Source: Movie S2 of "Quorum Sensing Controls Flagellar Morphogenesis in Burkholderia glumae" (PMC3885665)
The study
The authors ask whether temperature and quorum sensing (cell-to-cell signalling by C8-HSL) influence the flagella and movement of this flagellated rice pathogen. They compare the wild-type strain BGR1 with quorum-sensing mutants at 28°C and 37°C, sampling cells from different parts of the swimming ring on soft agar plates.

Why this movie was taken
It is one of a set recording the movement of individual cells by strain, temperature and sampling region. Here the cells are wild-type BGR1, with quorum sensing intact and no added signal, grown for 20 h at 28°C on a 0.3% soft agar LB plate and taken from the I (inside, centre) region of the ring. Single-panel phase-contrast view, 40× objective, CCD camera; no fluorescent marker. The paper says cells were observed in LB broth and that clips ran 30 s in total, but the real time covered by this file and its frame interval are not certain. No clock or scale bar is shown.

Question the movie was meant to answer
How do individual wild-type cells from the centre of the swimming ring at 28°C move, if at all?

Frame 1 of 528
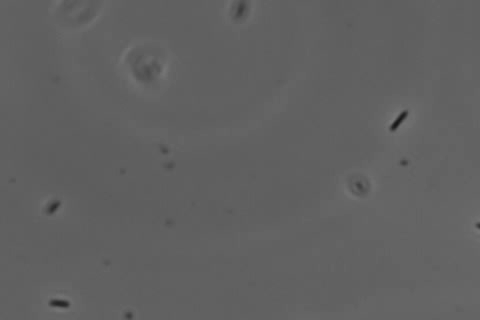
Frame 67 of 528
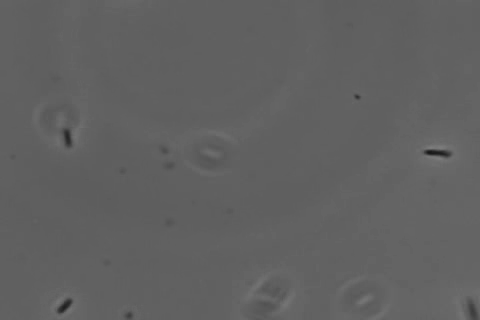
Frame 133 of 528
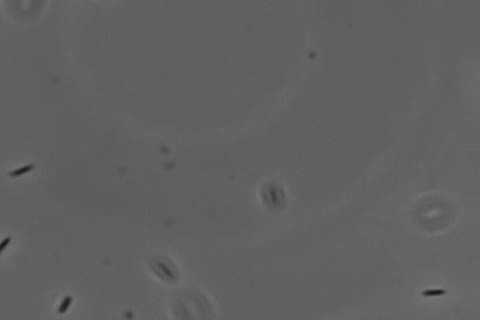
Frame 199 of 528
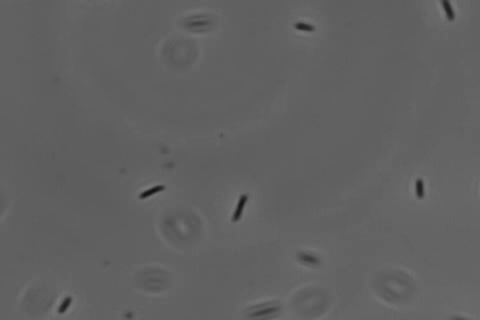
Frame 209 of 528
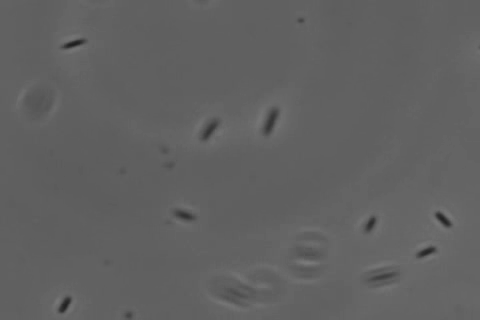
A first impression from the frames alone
Attached cell turns one way, stops for over 160 frames, then restarts slowly and speeds up in the same sense. Frames (earlier tracking): the anchored body turns counterclockwise more than seven times by about frame 116, at about 25° per frame. It then holds one angle until about frame 280. It restarts in the same sense at about 3° per frame and reaches about 8° by frame 517, without visible backtracking. Established: in Salmonella, stators leave or fail to bind a stalled motor, and rotation favours their rebinding. Inference: this could be a natural stall and stator-reassembly cycle in B. glumae, or a second contact with the glass that forms and then loosens. Keeping one sense through a long pause also means no switch was seen in this motor. The background does not predict this behaviour.

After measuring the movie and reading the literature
Spinning tethered bacterium stops, then slowly restarts
In one movie, one bacterium pinned to the glass spun about seven and a half turns, held nearly one angle for about 160 frames, then restarted about the same point in the same direction, much more slowly, and sped up without regaining its first speed.

The cause of this event is untested. What can be seen is one cell doing something once: 1 of 1 anchored cell in this movie, and neither of the two anchored bodies I could track in the five other movies opened.

Most cells here swim. One, at lower left, turns about a fixed point, as a bacterium does when a flagellum sticks to glass and its motor turns the body. I measured its angle in every usable frame and fitted its pivot. It makes 7.6 counterclockwise turns by frame 116, mostly at 24-30 degrees per frame but with slow spells. It then stays near one angle until about frame 279 and restarts in the same sense for 3.5 more turns. Half-turns after the restart shorten from 64 to about 20 frames, against about 6-7 for most of the first phase. The trend exceeds diffusive wander, though short-window speeds are uneven and discrete steps are neither shown nor excluded. The pivot is unchanged between spinning phases within about 0.3 pixel.

During the stop the angle jitters but its spread levels off; after restart the residual spread keeps growing. Free diffusion would give so small a range in about 1% of simulations, using an approximate diffusion value. The body was therefore probably held by something springy. Its estimated stiffness, 400-440 pN nm per radian without noise correction, is near the 400 quoted for a flagellar hook. A rotor without stators is Brownian, so complete stator loss fits less well.

Two readings remain close: a second flexible tether (about 45%) or a rotor locked behind its hook (about 30%). Several flagella per cell make the first available, but the unchanged pivot speaks against a changed contact. The restart follows a passing swimmer by two frames, yet three earlier passes did nothing, another preceded a slow spell, and near-contact frames fill a fifth of the stop. I give this little weight.

A cell in S7 shows only a slow-to-fast change, and a body in S1 only drifts. The paper's passages and Figs 1, 4, 5 and 7 do not show the event. The nearest paper opened reports imposed stall and stepwise recovery in Salmonella. What is left is one spontaneous case in wild-type B. glumae: real, modest, and needing many fast-filmed, labelled cells.

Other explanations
(A) Rotor locked in place, held through a soft hook, then torque regained (about 30%, inferred). FOR: unchanged pivot and sense; stop-phase variance of about 31-34 deg2 (half the MSD plateau) gives about 400-440 pN nm/rad by equipartition, near the hook torsional stiffness of 400 quoted in PMC9133114. CAVEAT: my arithmetic, assumed temperature, no correction for measurement noise, which was not measured separately; a filament tether could match. AGAINST: no speed steps resolved. (B) All stators lost, then rebinding, close to the reader's motor idea (about 10%). FOR: binding is slow at stall and rises with rotation in tethered Salmonella (PMC8163892); acceleration fits. AGAINST: a rotor without stators undergoes Brownian rotation (PMC9426426), whereas this angle is confined. That exclusion is only moderate: p about 0.01 with a diffusion value (17 deg2/frame) read from phase 3 residuals, which also contain speed changes and noise. (C) Regulated surface-contact stop (about 10%). FOR: most tethered P. aeruginosa stop, through FlhF (PMC6855561). AGAINST: there over 5-15 min, ending attached along the long axis; here brief and reversed. (D) Imaging artefact (<3%): no duplicate frames; neighbours keep swimming. (E) Flow or neighbour-driven turning (<2%): 11 net turns in one sense about a fixed point.

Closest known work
NEAREST, PMC8163892 (opened as passages): tethered Salmonella motors stall after an imposed assisting torque and recover in jumps as stators bind, boosted by rotation. Same: stall and recovery in a tethered cell. Differs: imposed, stepwise, recovers to the initial level, 4000 Hz imaging. PMC6855561 (opened as passages): tethered P. aeruginosa stop after attachment, FlhF-dependent; passages read show no restart like this. PMC9426426 (opened): stator resurrection at stall; stator-free rotor is Brownian. PMC9133114 (opened): hook torsional stiffness 400 pN nm/rad. PMC5491521 (not opened, abstract): tethers detach and re-attach. LEFT AS NEW: only that one wild-type B. glumae cell did this without any imposed load; two searches found no single-motor record in Burkholderia, which is not proof of absence.

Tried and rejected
Duplicate or spliced frames: none. Focus step at restart: slow drift only. Pivot shift or tilt: none between phases 1 and 3 beyond about 0.3 px; this counts against my own second-contact reading. Reversals: largest backtrack 11.7 deg. Discrete speed levels: not resolved; four-segment fit slightly better than cubic (9.4 against 11.9 deg) but with more parameters, so neither shown nor excluded. Free diffusion during the stop: disfavoured, p about 0.01 on range, with the null value uncertain. Azimuth-locked sticking: both phases slow near 90-135 deg (0.66 and 0.75 of mean), which may mean some surface drag, but other sectors disagree and the hold was near 236 deg. Contact-triggered release: not supported beyond one coincidence. Not done: separate measurement of angle noise; real-time speeds, since the frame interval is uncertain.

